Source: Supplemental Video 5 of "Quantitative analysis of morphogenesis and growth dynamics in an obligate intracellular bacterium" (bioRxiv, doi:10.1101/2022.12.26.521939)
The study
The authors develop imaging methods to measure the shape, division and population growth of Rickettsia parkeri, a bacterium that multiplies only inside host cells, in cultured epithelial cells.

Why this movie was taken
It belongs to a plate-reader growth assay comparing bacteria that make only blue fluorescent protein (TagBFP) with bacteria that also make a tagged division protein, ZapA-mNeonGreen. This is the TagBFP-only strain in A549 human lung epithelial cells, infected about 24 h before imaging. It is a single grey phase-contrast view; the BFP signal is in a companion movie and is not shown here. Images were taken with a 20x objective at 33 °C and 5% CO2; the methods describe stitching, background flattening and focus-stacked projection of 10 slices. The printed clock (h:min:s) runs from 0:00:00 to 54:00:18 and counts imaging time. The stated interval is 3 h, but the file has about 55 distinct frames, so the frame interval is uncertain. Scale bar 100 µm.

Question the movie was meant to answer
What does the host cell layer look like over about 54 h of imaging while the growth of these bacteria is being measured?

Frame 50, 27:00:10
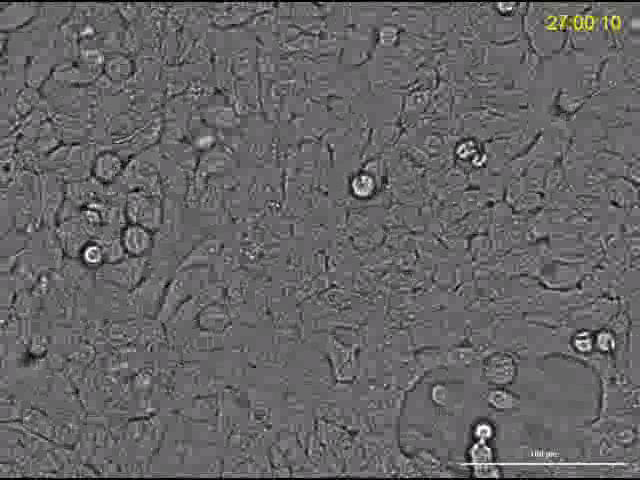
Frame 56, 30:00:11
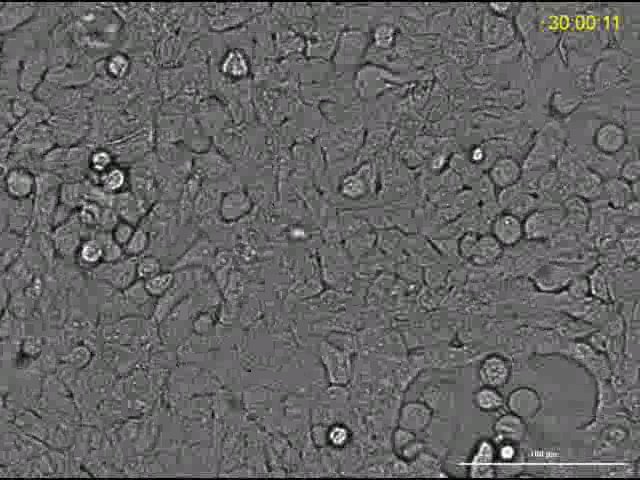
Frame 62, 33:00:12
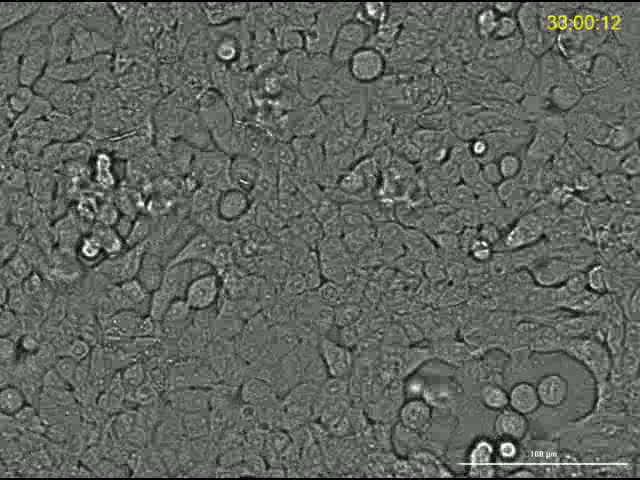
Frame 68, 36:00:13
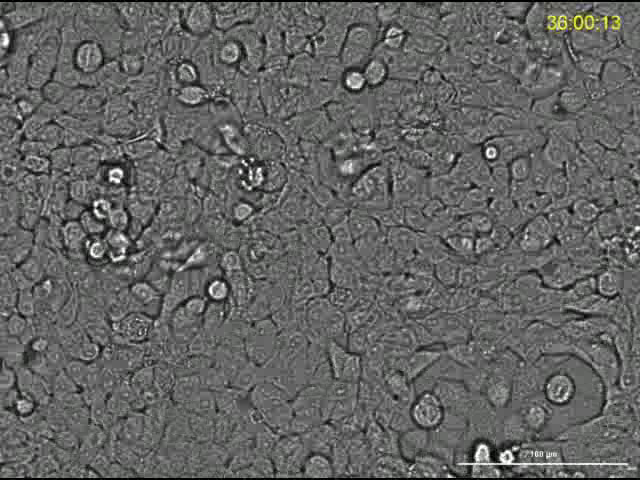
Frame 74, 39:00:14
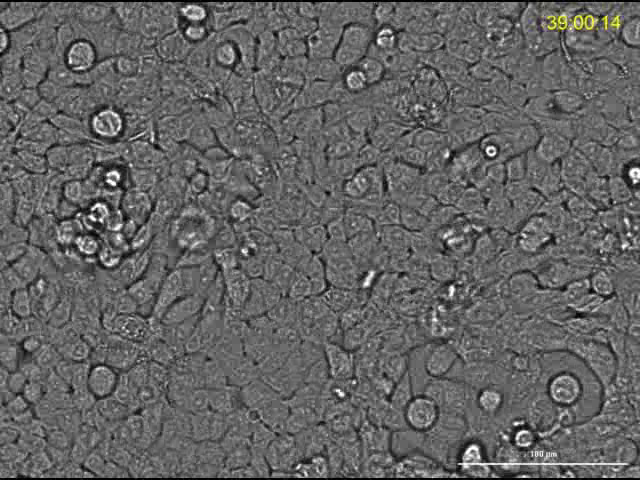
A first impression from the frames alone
Left cluster may be an infection mound: a group of cells squeezed up together, not independent deaths. Seen: from 27 h several cells round side by side around one persistent sphere. Through 54 h they stay a compact, many-bodied heap, ending as a tight rosette of about five or six refractile bodies. Flat cells remain joined around it, and from about 36 to 42 h some look curved or elongated around its right side. No hole opens beneath the heap. Established: epithelial sheets infected with Listeria or R. parkeri can form three-dimensional mounds, because uninfected neighbours move inward and squeeze softer infected cells out. Inference: the group fits an early or small mound. That would make host loss here partly a collective response by neighbours rather than lysis by bacteria. Clustered apoptosis, or floating corpses sticking together, remain possible.

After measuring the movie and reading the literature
Heap of dying cells near an infected patch
In one sheet of lung cells infected with Rickettsia, a tight heap of rounded cells forms about 20 micrometres from the patch with the strongest earlier bacterial glow; neighbours drift towards it by only 2-3 micrometres in 33 hours, too little to show that they squeezed it up.

The tests that would settle this claim cannot be run here: there is no uninfected well, no height map, no nuclear tracking, and the phase and BFP movies could not be registered by content (z~1, against z~6 for Videos 7/8). The mechanism is therefore untested.

What is seen is one heap. Rounded bodies concentrate at the left site far beyond chance at 27-39 h, at 4.1 times field density, and the excess dissolves into general rounding by 51-54 h. Only 19 distinct time points exist, 3 h apart. A packed group of cells is already there at 3 h, bodies arrive and swap, and the spindle cells on the right came first. So crowding precedes the rounding, and a stable many-bodied mound is not established.

The companion BFP movie leans towards an infection focus. The heap ranks at the 96th-98th percentile from 15 to 33 h, and the strongest extended patch lies about 19 um away. With an automatically placed centre it is at the 94th percentile, and BFP tracks rounding density across both fields only at p=0.050 and 0.071. Later the heap is not special: 59th percentile at 36 h and 56th-89th from 42 h, apart from 98th at 39 h.

Neighbour motion is the critical test for squeezing. A matcher that recovers about 80% of imposed flow reads 0.32 px per 3 h inward after 21 h, above all distant centres. But the confidence intervals include zero and the sum is only 2-3 um in 33 h. Before 21 h the flow was outward, and flow does not track rounding density in either field (p=0.19, 0.41). Rounding cells pulling on their neighbours would do as much.

Counting all automatically chosen groups, both signs together appear in 1 of 6 groups in Videos 5/6 and 1 of 8 in Videos 7/8; 12 of 14 lack the pair. Chance would give fewer than two if the signs were independent, but the heap was chosen first and the signs are weak.

The defensible reading is clustered cell death at a crowded spot, probably over or beside an infection focus (about 60%). Active squeezing is possible (about 20%) but not shown.

The source paper uses the movie for whole-field growth curves and the passages read do not discuss heaps. Supplemental Fig 3 suggests that Videos 1 and 3, captioned A549, show Vero cells, so they are no control. The nearest opened paper is PMC9257086, on Listeria mounds in MDCK cells with coordinated neighbour migration. What remains is one possible, unproven instance of that known kind.

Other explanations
(a) Passive death of adjacent infected cells, retracting and pulling neighbours by a micrometre or two: ~40%; fits early BFP and tiny flow. (b) Collective mound by neighbours: ~20%; fits the flow maximum at this heap and at 1 of 8 groups in Video 7; against are the 2-3 um total, CIs including zero, no flow-density relation, and 12 of 14 groups without the pair of signs. (c) Crowded or piled-up spot from the start, not infection: ~25%; packed cells by 3 h. (d) Floating dead cells settling and sticking: ~15%; some bodies arrive and swap, but the heap keeps its place. (e) Frame or compression artefact: rejected for 30-54 h; blocks at 12-27 h do limit the onset time.

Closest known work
PMC9257086 (opened by passage): Listeria in MDCK; uninfected neighbours move to the focus from ~16 h and squeeze infected cells into mounds by ~24 h, as found in the cited Bastounis 2021. Same: heap near an infection focus, possible inward neighbours. Differs: MDCK and Listeria, confocal volumes, coordinated migration; here R. parkeri in A549, phase only, 2-3 um. 'R. parkeri' and 'A549' gave no match there. That R. parkeri also makes mounds is recalled of Bastounis 2021, which was not found or opened. Left as new: only a possible instance in A549. Search abstracts only: PMC11852777 (measles infectious centres detach en masse), PMC11796396 (R. parkeri spread).

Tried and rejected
Whole-field phase-BFP registration: fails for Videos 5/6, works for 7/8. Stage jitter as registration proof: plate-wide. BFP at isolated rounded bodies: near field median. First coarse flow map too noisy. Hand-picked Video 7 groups were not blind, so replaced by automatic groups. My first use of Videos 1 and 3 as evidence of A549 piling is withdrawn, because they resemble the Vero panels.

